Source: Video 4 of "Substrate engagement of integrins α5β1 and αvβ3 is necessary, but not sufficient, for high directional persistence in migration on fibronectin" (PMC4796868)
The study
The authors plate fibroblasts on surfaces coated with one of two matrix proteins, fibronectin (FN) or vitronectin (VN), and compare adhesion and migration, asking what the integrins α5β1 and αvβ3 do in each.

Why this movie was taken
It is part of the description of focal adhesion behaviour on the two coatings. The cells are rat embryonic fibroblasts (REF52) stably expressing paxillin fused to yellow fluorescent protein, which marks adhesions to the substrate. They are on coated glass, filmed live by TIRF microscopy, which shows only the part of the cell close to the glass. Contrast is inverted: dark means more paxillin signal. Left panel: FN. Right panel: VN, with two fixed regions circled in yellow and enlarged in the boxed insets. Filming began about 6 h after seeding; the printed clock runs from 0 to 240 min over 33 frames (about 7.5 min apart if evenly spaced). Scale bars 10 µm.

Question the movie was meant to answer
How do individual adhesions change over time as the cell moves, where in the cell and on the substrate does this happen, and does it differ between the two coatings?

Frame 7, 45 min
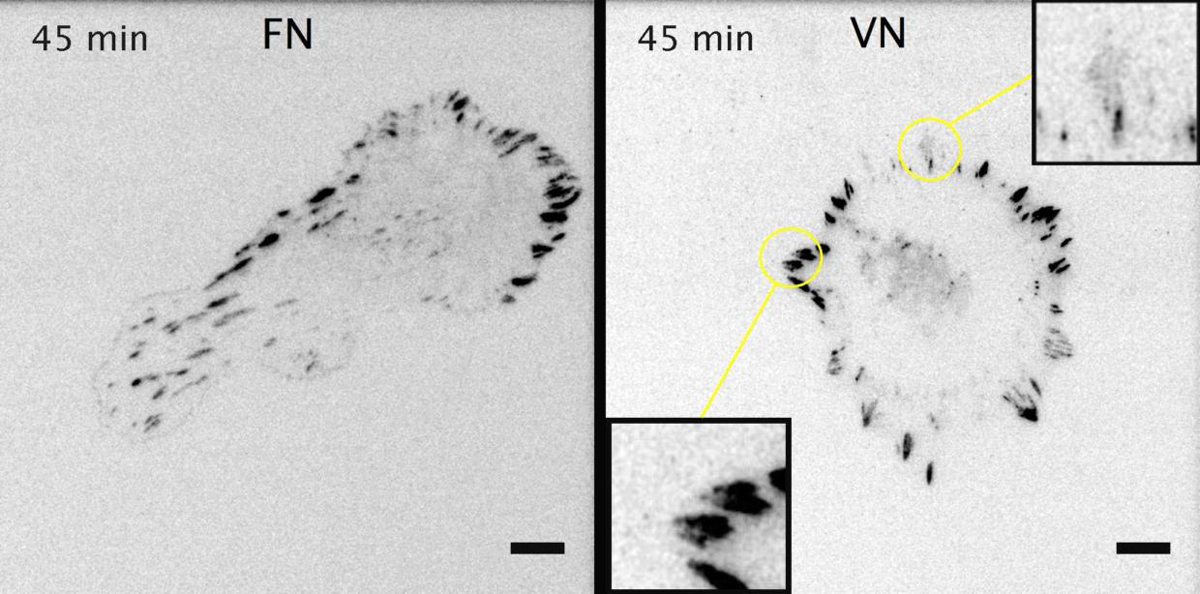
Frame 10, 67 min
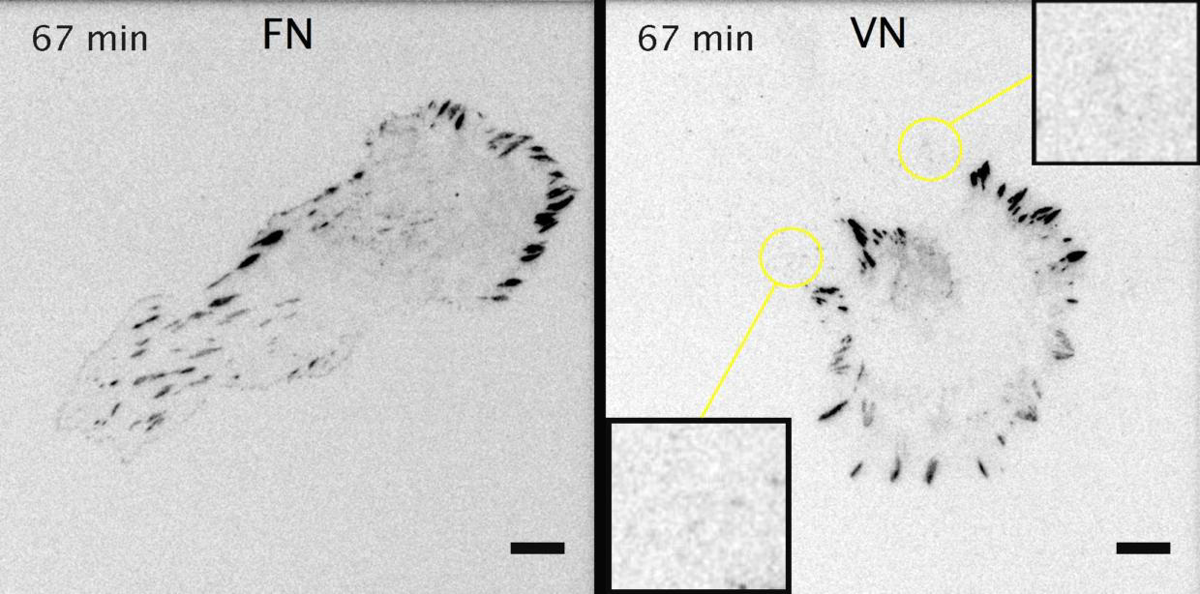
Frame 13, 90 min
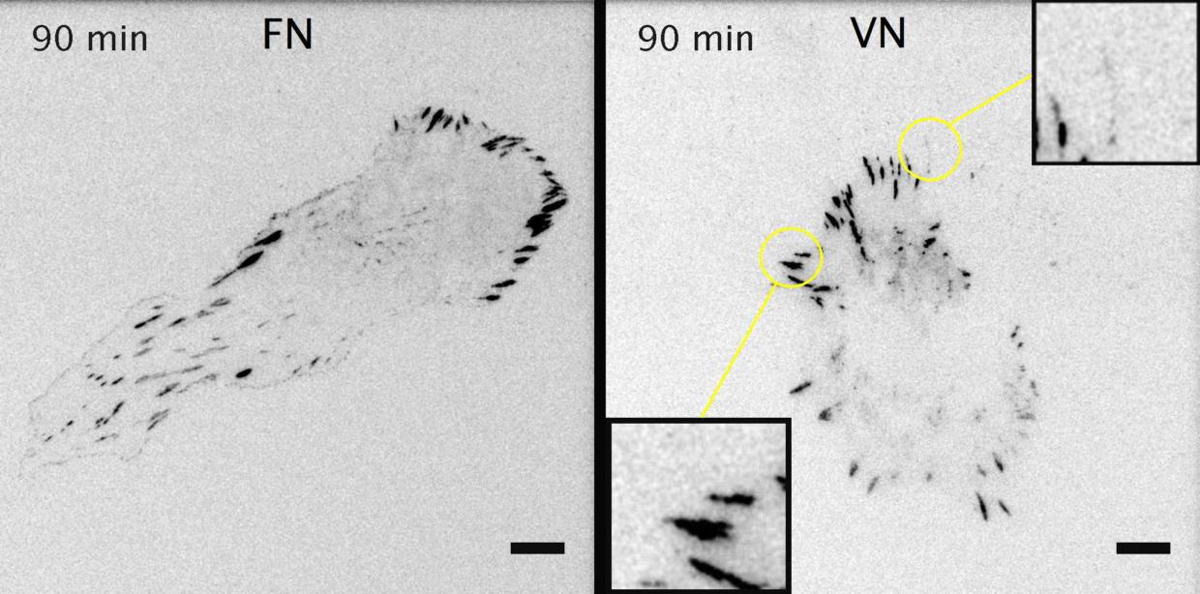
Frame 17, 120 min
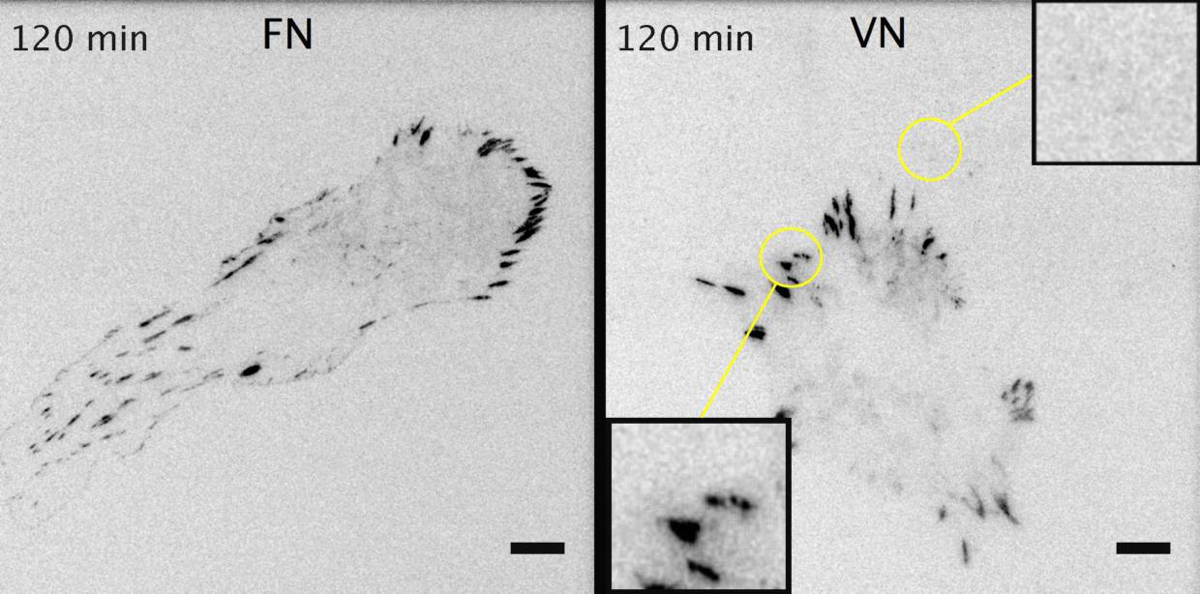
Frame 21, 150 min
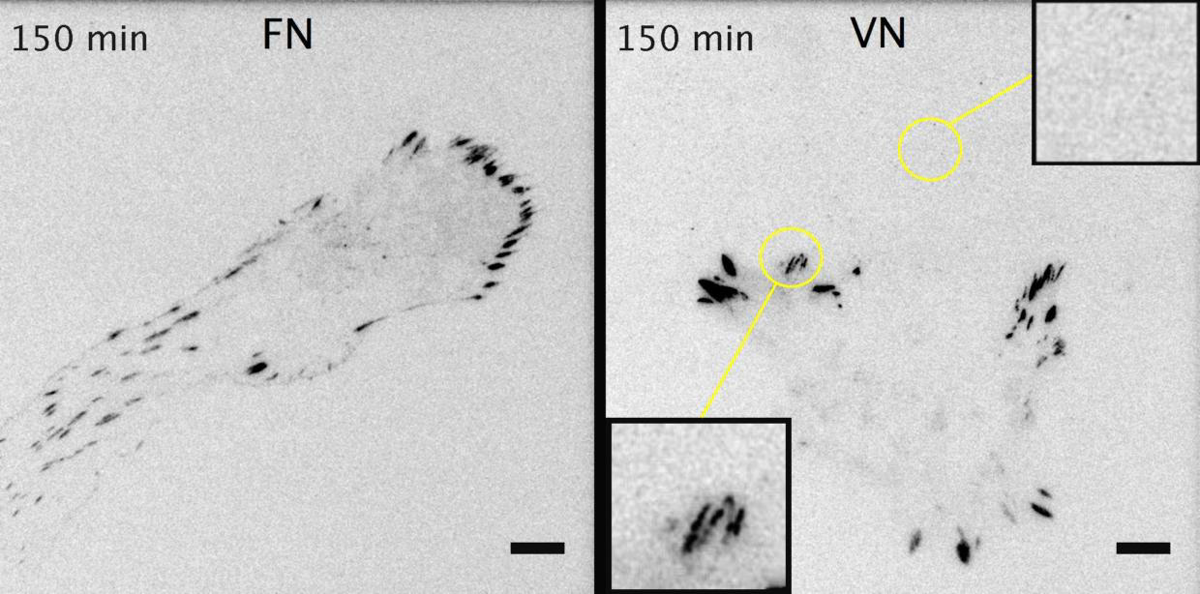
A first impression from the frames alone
Emptied vitronectin sites are re-occupied by new adhesions after long gaps without paxillin. Frames: the left-hand group, dense at 45 min, is gone at 52. Three plaques stand there again at 82-90, and three stand in nearly the same places at 195, after the site was empty at 172-187. The upper row of 112 min is lost by 127, and slender plaques return along it at 172 although no paxillin was detectable there from 127 to 165. The earlier notes measured more overlap than for displaced positions on VN, and none above displaced positions on FN. Inference: something paxillin does not report may mark the site. Candidates are integrin or membrane left on the glass, locally remodelled vitronectin, fibronectin secreted by the cell, or paxillin-poor alphavbeta5 contacts (known as a vitronectin receptor and as the integrin of reticular adhesions). A repeated cell outline, or a lamella that lifted without withdrawing, could also explain it.

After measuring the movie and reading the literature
Retreating cell re-plants adhesions in its old spots
In one fibroblast on vitronectin, about half of the adhesions built on glass that had gone dark overlapped places where older adhesions had stood, an event the authors already named in their video legend without measuring or explaining it.

What is missing comes first. Nothing in these files images membrane, β5 or the substrate through the empty interval, so the cause is untested, and no other movie holds a vitronectin cell that clearly withdraws and returns.

The event itself is real, in one cell with two returns. At the left circle three plaques vanish between 45 and 52 min and three stand there at 82-90. The site later holds plaques of a different orientation, empties at 172-187, and by 195 shows nearly the 90 min pattern again (correlation 0.90, against 0.94 for consecutive frames). In the upper row, 78-87% of new adhesion pixels at 180-187 min lie on the row of 90-112 min.

Adhesions line an edge, so a returning edge gives overlap for free. I therefore took only the 116 adhesions whose site had been dark for three frames. On average 41% of their area lay on old footprints, against 14% after shifts along the margin; rotating each set gave a sharp maximum at zero, and seven of eight return frames peak there individually. Yet half of the 116 hardly touch an old site, and several frames show no reuse. Other measurements also weaken the reader's version: the 45 and 195 min patterns match only marginally, the upper circle inset does not match in detail, and the upper row starts refilling by 157-165 min. Fibronectin gives 12 usable events, too few to claim a difference between coatings.

What holds the place? Lamella haze disappears in the gaps, favouring true withdrawal, though TIRF would also lose a lamella lifted a few hundred nanometres. A residue of about 2-7% of a plaque stays at the left site, and sites about to be reused are slightly brighter than fresh ones. I infer membrane left at plaque tips. Against a primed site, reused adhesions grow no faster than fresh ones. Fig. S1 disfavours secreted fibronectin and remodelled vitronectin. Vacated β3 plaques in Video 3 leave no detectable β3; β5 was never imaged.

Video 5 shows excess reappearance on both coatings, so it does not support a vitronectin effect. A fibronectin cell that retracts and returns under DMSO shows none, with the drug as confounder.

The finding is the authors' own: their legend states it and their circles mark it. Footprints guiding whole cells and β5-anchored tracks are known. Seven searches found no paper measuring reuse of emptied sites by single adhesions. What is added is a measurement; the mechanism stays open.

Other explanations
(a) Lamella lifted over the sites and settled back, stress fibres in place: about 27%. For: three plaques return within one 7.5 min interval (f26-27) with nearly the same geometry as at f13. Against: haze loss and new inner-edge plaques, though TIRF cannot separate lifting by a few hundred nm from withdrawal. (b) Repeated internal layout with no mark on the glass: about 15%. For: nucleus stays roughly in place. Against: an 8 deg rotation of the whole set cuts overlap to about 40%. (c) Deposited fibronectin or remodelled vitronectin: about 5%. Against: Fig. S1 D, E, G report none on VN at 6 h; a mark below detection is not excluded. (d) Paxillin-poor αvβ5 contacts or integrin left on glass: about 6%. β5 not imaged; at 20 vacated β3 plaques in Video 3 contrast falls to 0.88±0.4 v null 1.04, but that cell did not return. (e) Patchy coating: about 2%, untested. Spliced or repeated frames: not supported, consecutive VN frames differ by 8-13 grey levels.

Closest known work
Nearest is the source, PMC4796868 (opened): same movie, same claim; left as new are only the null-model measurement, the faint residue and the unaltered assembly. PMC8257581 (opened): cells leave long-lived footprints and retrace them; whole trajectories on micropatterns, not single adhesions. PMC10431708 (opened): fibroblasts leave β5-anchored membrane tracks from retraction fibres lasting days; cancer cells adhere to them, but their focal adhesions did not overlap tracks, which counts against the simplest membrane-remnant reading. PMC4167701 (opened): REF52 β3 adhesions on filopodia shafts mature as lamellipodia cycle over them, on FN, no emptied-site reuse. PMC10920918 (opened): canonical and paxillin-negative αvβ5 adhesions interconvert on vitronectin; supports (d) in principle only.

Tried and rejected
Threshold flicker: rejected by requiring 3 dark frames. Outline alone: rejected by whole-set rotation and shifts along the margin. Faster re-assembly at old sites: not found. FN as clean negative: rejected, 12 usable events. Repeat in Video 5: not accepted, FN shows it too and dark gaps were not required. β3 residue: none in Video 3. FN deposition or VN remodelling: disfavoured by Fig. S1. Fine match of the upper circle with its earlier plaques: not supported by correlation.

